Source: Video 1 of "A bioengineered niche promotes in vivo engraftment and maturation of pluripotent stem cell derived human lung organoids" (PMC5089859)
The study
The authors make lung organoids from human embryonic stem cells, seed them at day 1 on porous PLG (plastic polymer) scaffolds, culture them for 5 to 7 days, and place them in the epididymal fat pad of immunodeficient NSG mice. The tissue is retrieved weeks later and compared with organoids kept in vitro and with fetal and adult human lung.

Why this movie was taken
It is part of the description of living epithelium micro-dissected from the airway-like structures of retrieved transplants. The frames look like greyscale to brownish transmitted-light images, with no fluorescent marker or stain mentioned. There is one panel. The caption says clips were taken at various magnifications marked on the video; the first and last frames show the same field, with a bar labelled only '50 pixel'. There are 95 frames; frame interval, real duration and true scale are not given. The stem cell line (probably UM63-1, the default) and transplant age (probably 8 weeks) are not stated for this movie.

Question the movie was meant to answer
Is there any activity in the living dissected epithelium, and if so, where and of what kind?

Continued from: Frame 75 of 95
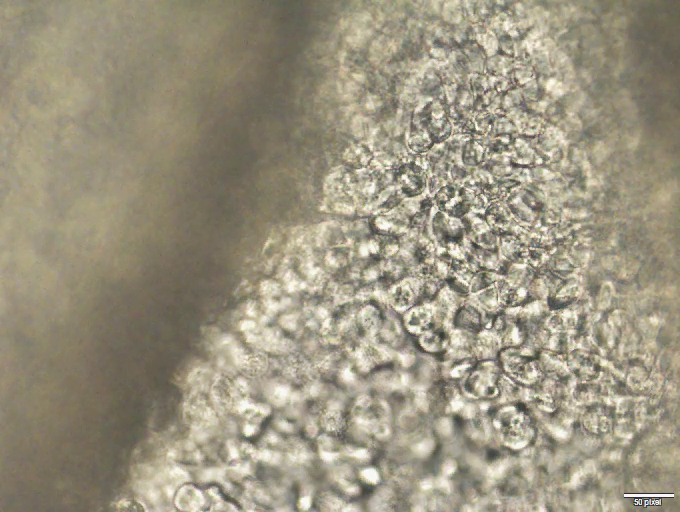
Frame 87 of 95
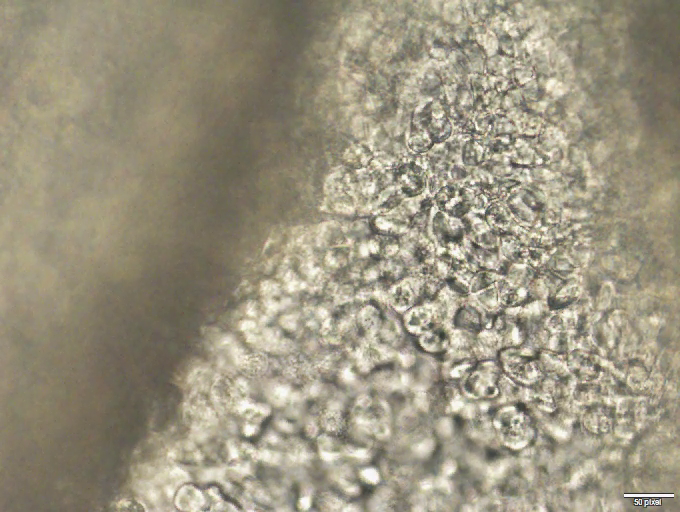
The patches still beat at their own tempos, so the sheet as a whole is not synchronised. Above the two large round cells the pattern recurs about every 2.5 frames, on the fluid side about every 3, and in a patch toward the blurred side of the lower sheet nearer 3.8. Neighbouring ciliated cells in human trachea also start their beats at different times (PMC7468155), and beat rates vary between regions of cultured human airway epithelium (PMC6467870).

Within a patch, neighbouring points brighten at different moments, as cilia slightly out of phase would do. With so few frames per cycle, a travelling wave and its direction cannot be read, so metachronal coordination and mucus transport remain untested. The oval, wedge-shaped and lens-shaped cells keep their places, the streaks stay still, and the blurred cells beyond them are not visibly pushed by a current.

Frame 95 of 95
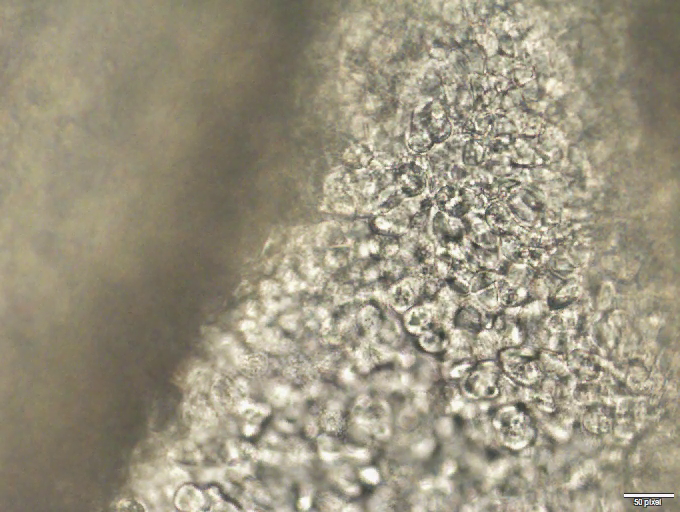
The epithelium ends the movie still active: the same cell-sized patches oscillate as strongly as at the start, while the oval, paired rounder, wedge-shaped and lens-shaped cells keep their outlines and neighbours. The motion is rapid, rhythmic, fixed in place and limited to certain cells, which together make ciliary beating by multiciliated cells by far the likeliest cause.

The strong patches repeat every 2.3 to 3.8 frames. If the video ran at 25 to 30 frames per second, which is not stated, that would be about 7 to 13 beats per second, in the range of human trachea, where about 12 was measured (PMC7468155). Faster beats could look slower at this sampling. The streaked edge beside the oval cell is not where the activity lies. FOXJ1 and acetylated tubulin staining would confirm cell identity, and tracer particles would show whether the beating moves fluid.

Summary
Airway epithelium works as a joined sheet. In native airway, basal cells renew it, secretory cells supply mucus and protective proteins, and multiciliated cells move that mucus with dynein-driven cilia anchored by basal bodies. This fragment grew from embryonic stem cells as lung organoids, matured in a mouse fat pad, and was dissected for live imaging.

From frame 1 to frame 95, about a dozen cell-sized patches flickered rapidly and in place, the strongest changing six to eight times as much as the quiet tissue around them (frames 7, 29, 69, 95). They lay beside the box-shaped cell, above the two large round cells, along the flank of the granular round cell, next to the wedge-shaped cells and on the fluid side of the sheet. Strength did not decline. The paired rounder, oval and wedge-shaped cells kept their outlines and neighbours, so no contraction, shedding or rearrangement was visible. Surfaces moved while junctions held firm.

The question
Yes, there is activity. It is rapid, rhythmic motion confined to many separate patches, mostly within the face of the packed sheet and more weakly in blurred tissue beyond and below it. The strong patches repeat every 2.3 to 3.8 frames, each at a stable tempo of its own, while equally sharp cells between them stay still. That excludes drift and compression flicker as the cause and argues against thermal jiggling of granules. Ciliary beating by multiciliated cells is by far the likeliest explanation, and implies working dynein and ATP, so these cells are probably alive. No marker confirms the identity, and single cilia are not resolved. The frame rate is unknown, so true beat frequency is not given, and faster beats could appear slower. The streaked edge beside the oval cell does not move. Fluid transport was not seen and, without tracers, not tested.

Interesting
1. Patches differ in tempo, and one in the blurrier lower tissue swings only about once every 15 frames. This could be cells beating independently before coordination matures, or sparse sampling of fast beats. I am confident that the apparent tempos differ, but not of the cause. High-speed imaging with tracer beads would test both explanations and show whether flow is directed; blocking dynein should stop a true beat.

2. A dark, curved border separates the tightly packed upper cells from the rounder, blurrier cells below, and lasts throughout. It could be a fold, or a boundary between cell types. A fold seems likelier, since weaker rhythmic motion also occurs below it. A focus series with E-cadherin, P63, FOXJ1 and vimentin staining would distinguish these.

3. Some rounder cells contain coarse granules that stay still although the surface beside one of them beats strongly. They could be secretory cells storing product, or cells stressed by dissection. Confidence is low, since shape cannot decide. Viability dye with mucin and SCGB1A1 staining would help, as would adding ATP, since such purinergic signals are reported to make airway secretory cells release their contents (PMC3581098).

